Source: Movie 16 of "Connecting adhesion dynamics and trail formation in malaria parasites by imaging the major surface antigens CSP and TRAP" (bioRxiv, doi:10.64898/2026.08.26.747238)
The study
The authors film Plasmodium berghei sporozoites, isolated from mosquito salivary glands, gliding on glass. They use orbital-ring TIRF microscopy, which excites only fluorophores close to the glass, to follow fluorescently tagged surface proteins and actin filaments, with or without TLCK, a protease inhibitor.

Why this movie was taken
It looks at the motor machinery beneath the membrane. The sporozoite expresses an actin chromobody fused to GFP, a nanobody that recognises actin filaments; signal marks where filaments accumulate. Figure 7A appears to be the condition without TLCK. Single panel, apparently in inverted greyscale (darker means more signal). The printed clock runs from 00:00 to 00:08, presumably min:s; with 17 frames that is about 0.5 s per frame, although the methods give 1 s for this line. Scale bar 5 µm; playback 5 frames per second. Neither end of the parasite is labelled.

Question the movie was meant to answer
Where in a gliding sporozoite is the actin filament signal, what shape does it have, and does it change over time?

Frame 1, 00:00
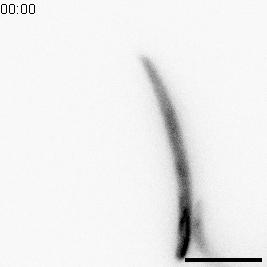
The sporozoite is a crescent-shaped cell that glides forward without the protrusions of a crawling cell. In the established model, myosin A is anchored to the inner membrane complex just beneath the plasma membrane and drives actin filaments rearward. Those filaments are coupled to adhesins such as TRAP that grip the substrate, so the cell moves forward. At the rear, adhesins are shed by proteolysis and filaments must be disassembled for their actin to be reused. The chromobody asks where filaments build up in that cycle, and whether the build-up is stable.

Here the parasite, about 13 µm long and gently curved, already has a strongly polarised filament distribution. Chromobody is concentrated in the last 3 µm or so of one end, where two dense strands flank a paler core and merge toward the tip; a weaker shoulder extends about 1 µm further forward. This fits filaments packed in the narrow space under the membrane. Cryo-tomography of P. falciparum sporozoites does find filaments piling up there at the rear pole, along with cytoplasmic bundles (PMC12019134). The weaker signal along the rest of the body probably combines unbound chromobody with sparse filaments, and it fades toward the opposite tip, which may also sit farther from the glass.

The actin-rich end is probably the rear, but one frame cannot show direction of travel. The faint streak beside it may be another sporozoite, largely out of the TIRF field.

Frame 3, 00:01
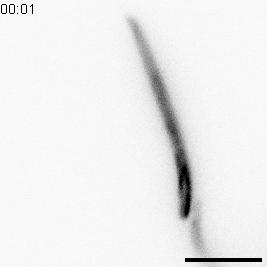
The sporozoite is gliding with its actin-rich end trailing, so the filament build-up is at the rear, as suspected. Both tips advance about 2.6 µm, roughly 2.6 µm/s by the printed clock (half that if frames are 1 s apart).

The chromobody-rich zone keeps its length of about 3 µm and travels with the cell. In the model, filaments coupled to gripping adhesins would stay nearly still on the glass while the body moves over them, so most of this pool cannot be locked to the substrate. Either filaments are retained at the rear, or arrival balances disassembly; total signal cannot separate these.

Within the zone, filaments still form an elongated loop around a paler core, denser along the convex side toward the rear tip.

The body's curve flattens slightly, because the cell flexes or has begun to turn on its long axis. The faint streak stays behind, so it is not part of this cell's actin zone.

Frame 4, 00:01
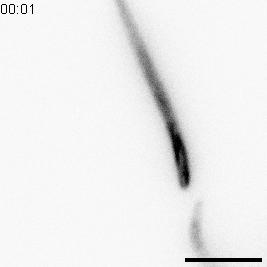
The sporozoite keeps gliding with its actin-rich end trailing, and the filament pool rearranges as it travels. The rear tip advances about 2 µm in one frame, or nearly 4 µm/s by the printed clock, faster than the 1-2 µm/s usually quoted for sporozoites (PMC12019134). Gliding speed varies from moment to moment, so a single fast step is plausible.

The front of the filament loop moves forward at least as far, so it keeps its place relative to the rear tip. This strengthens the case that the pool is maintained within the cell rather than fixed to the glass.

Chromobody now concentrates along the concave side at the front of the loop, while the convex strand thins there and stays dense near the tip. Filaments may be arriving along one side as others disassemble, or existing bundles may be shifting. The body's curve is also flattening further, so a roll about the long axis, bringing a different flank toward the glass, could equally alter this balance. The front tip has left the field.

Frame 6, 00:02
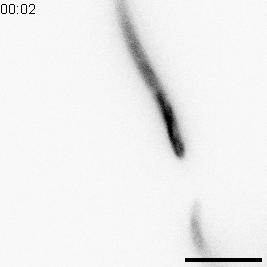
The sporozoite keeps gliding but more slowly, and its crescent loses its original curve as the rear filament pool changes from a loop to mostly one band. The rear tip covers about 2 µm over two frames, roughly half the previous step per frame, with no full stop; by the clock this is about 2 µm/s. Sporozoites are known to glide in a stick-slip fashion as adhesions form and release (PMC8557484), which may explain the slowing.

The body is now almost straight overall: both the front half and the last 2 µm bend slightly the opposite way to before, leaving a shallow S. A crescent turning over on its long axis would pass through such a near-straight view, though active flexing could also produce it.

Chromobody now lies mainly in an oblique band along the originally concave flank, while the convex strand near the tip fades and the paler core closes. The front edge of the zone keeps pace with the rear tip, so the pool's position is stable while its apparent arrangement is not. If the cell is rolling, flank strands would swing over one another and could look like a single band, without filaments moving inside the cell; disassembly at the tip remains possible.

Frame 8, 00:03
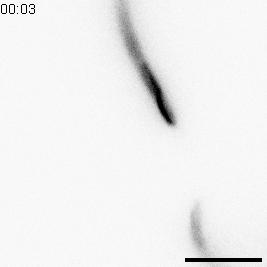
The sporozoite keeps gliding at a steady pace while its body curves the opposite way from the start, and its rear filament pool gathers into one oblique band that reaches the tip. The rear tip advances about 2.2 µm in two similar steps, and the front edge of the pool moves by the same amount, so the pool again keeps its place within the cell. Including its weaker front end, the pool spans about 4.5 µm, much as it did earlier.

The chromobody band crosses the body in a shallow S, lying along one flank at the front of the pool and the opposite flank toward the tip. A bundle winding partly around the periphery would look like this, though two strands each dense in a different place would too.

Total chromobody near the tip is almost unchanged while the signal narrows into the band, so the earlier fading of one strand was not continuing filament loss. The side that was convex is becoming the concave side, most simply explained by the crescent rolling about its long axis as it glides. The band could then be the same peripheral filaments seen from a new angle, although real rearrangement is not excluded.

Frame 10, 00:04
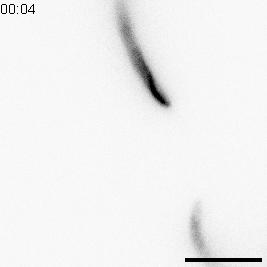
The sporozoite slows as its reversed curve deepens, and the densest part of its filament pool appears to contract toward the rear tip. The tip advances about 1.3 µm in two steps, the second shorter, against 2.2 µm over the previous two. The rear now hooks more strongly, but this extends a bend that has been growing since the curve began to reverse, and the body ahead curves the same way. Continued rolling of the crescent therefore explains the hook at least as well as a rear adhesion that lets go late; the contacts are not labelled here.

The whole pool still spans about 4.5 µm, so it again travels with the cell. Its densest band shortens from roughly 3 to just over 2 µm, while chromobody in the front half of the pool becomes paler and more evenly spread across the body. The bare body ahead dims by a similar 10-15%, yet the last 2 µm do not dim. That pattern fits the body beginning to rise from the glass in front of a well-attached rear, so the apparent contraction need not mean filament loss, although some disassembly cannot be excluded.

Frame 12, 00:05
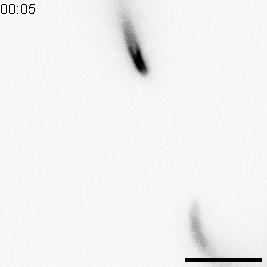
The sporozoite's rear speeds up again while the body ahead lifts from the glass, and the filament pool takes on a short, broad shape. The rear tip advances about 2.5 µm in two steps, nearly double the previous interval. The hook is still there after the first step; in the second the tip swings back in line with the body, just as the body beyond the pool dims to roughly half. A flexed rear recoiling after an adhesion lets go would fit, and loss of grip at the rear is known to precede bursts of speed in sporozoites on soft gels (PMC12884444). Tilting the curved cell up from the glass would also straighten its outline, and the simultaneous dimming favours tilting as at least part of the answer.

Chromobody now fills most of the width of the rear, and the densest zone shortens from about 2 to 1.6 µm. Its front edge forks into two strands around a paler notch, the denser on the flank that was inside the bend. Two peripheral strands therefore look more likely than a single winding bundle, with the earlier band perhaps partly a side view. Signal in the last 1.5 µm does not fall, so the shorter-looking pool is better explained by lifting in front of it than by filament loss at the rear.

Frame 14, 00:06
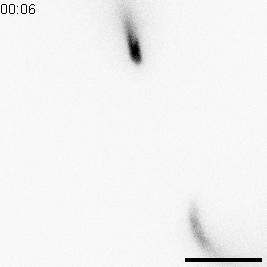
The sporozoite's rear nearly stalls, yet its actin pool stays in place. The tip advances about 0.7 µm in the first step but only about 0.1 µm in the second, while the rear swings about 10° into a new heading. An adhesion holding the rear could cause this, but with the body ahead still lifting, poor grip further forward or a pause in motor drive is as likely. The front is out of view, so I cannot say the whole cell has stopped.

The densest zone remains about 1.5 µm long and the signal in it holds steady, so filament build-up does not disperse as the rear slows, though one short step is a weak test. The fork has become a slanted front edge, with one flank strand, opposite the one that was denser, reaching further forward. The tip itself does not lose signal; what dims is the front margin of the zone and the body beyond it. That points to further lifting or a small roll rather than filaments shortening at the tip.

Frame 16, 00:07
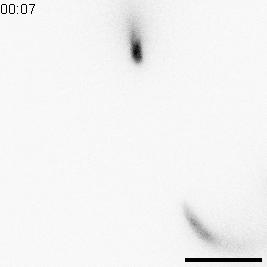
The sporozoite's rear has now stopped, and the body pivots around it. The rear tip moves less than 0.1 µm over two steps. Meanwhile the body ahead swings by roughly 5-10°, mostly in the second step, and becomes dim and diffuse, as expected if it lifts from the glass. This favours lost grip further forward with the rear still attached, over a motor pause alone. Sporozoites held at one end are known to wave like this, but the front remains out of view.

The filament pool stays at the rear without forward progress, so the build-up outlasts at least a brief stop. One flank strand still reaches further forward. Chromobody dims even in the densest zone, now about 1.3 µm long; partial lifting explains this as well as disassembly.

The fainter object nearby is clearly a crescent that swings sideways, so it is probably another, loosely attached sporozoite. Its chromobody is strongest just behind its visible tip, but its polarity is unknown.

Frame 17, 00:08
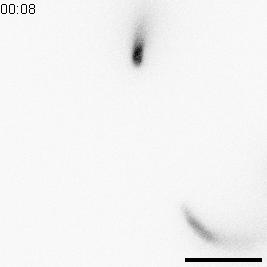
The sporozoite remains held near its rear while its body swings across to the other side, about 15° and further than before. The rear tip does not advance; if anything it slips back by 0.1-0.2 µm, so forward transport has not resumed. The dim, blurred body ahead is probably still off the glass, which supports attachment at the rear with lost grip further forward. Motor activity and fluid drag could both drive the swing.

The actin pool pivots with the rear, and its densest zone stays about 1.3-1.5 µm long with no clear further dimming. Its forward extension now lies on the opposite flank, following the body's new lean. So the longer flank strand I described may partly reflect body tilt or roll rather than filament rearrangement.

Across these frames, chromobody stays polarised to the rear during gliding, slowing and arrest, while its shape varies from loop to band to compact patch. Rear filament build-up therefore does not require continuous forward movement over these few seconds, but this signal cannot show how fast its filaments turn over.

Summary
In the established model, myosin A, anchored to the inner membrane complex, drives adhesin-coupled actin filaments rearward, which pushes the sporozoite forward. Here the actin-rich end trails. From 00:00 to about 00:06 the rear advances roughly 13 µm, about one body length, or near 2 µm/s by the clock (half that at 1 s per frame).

Gliding is uneven, and the crescent changes its stance on the glass. Between 00:01 and 00:05 its curvature flattens and then fully reverses, most simply because it rolls over on its long axis. It slows around 00:02 and again at 00:04 as the reversed curve deepens. At 00:05 the rear speeds up and straightens while the body ahead dims, probably lifting. During 00:06 the rear nearly stalls. From 00:07 it stays put while the dim body swings around it, apparently attached only near the rear.

The filament pool travels with the cell throughout. It goes from a loop (00:00-00:01) to an oblique band (00:02-00:04), then to a short, broad patch (00:05-00:08). It persists after forward progress stops, so build-up does not need continuous gliding over these few seconds.

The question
Partly answered. Location is clear: chromobody concentrates at the rear in every frame, with direction of travel established by 00:01. The companion cell in Movie 17 also trails its actin-rich end throughout. Shape is visible: two strands around a paler core at 00:00-00:01, a band at 00:04, and a compact patch at 00:06 and 00:08. The pattern changes within seconds, and the densest zone appears to shorten from about 3 to 1.3-1.5 µm. Much of this may be a changing view. The loop-to-band change accompanies the curvature reversal, and the shortening accompanies dimming of the body ahead, while signal in the last 1.5 µm stays roughly constant from 00:01 until it falls about 15% late in 00:07. Real rearrangement is not excluded: in Movie 17 the pool also varies in a cell that keeps circling the same way. The front leaves view soon after 00:01, and chromobody signal cannot measure turnover. This is one cell.

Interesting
1. The rear pool survives arrest (00:06-00:08). Filaments may be retained there, or assembly and loss may stay balanced. Persistence is fairly certain for about 2 s; the mechanism is unknown. Cryo-tomography suggests disassembly at the rear pole is rate-limiting (PMC12019134), which would help filaments linger. Longer pauses, photobleaching of the pool, and jasplakinolide or cytochalasin D could test this.

2. The cell starts with its concave side to the left of its travel, the handedness of the counterclockwise circles in Movies 17 and 18 and of most sporozoites on flat supports (PMC12884444), and loses productive gliding soon after that curve reverses. If it has rolled onto its less usual side, contacts there may grip poorly. The reversal is certain, the roll likely, and the link to arrest a guess. Fast 3D imaging with a marker on one side of the cell, or contact imaging alongside tagged TRAP, would test it.

3. The loop around a paler core (00:00-00:01) and the fork at 00:05 suggest filaments lining the periphery, perhaps as two strands or a sleeve seen in section. Cryo-tomography shows filaments under the membrane at the rear, in some cells as a one-filament-deep shell (PMC12019134). Moderate confidence in a peripheral arrangement, low in strand number. Fast 3D super-resolution and a cytosolic marker could test this, ideally with a second actin probe because chromobody may stabilise filaments.

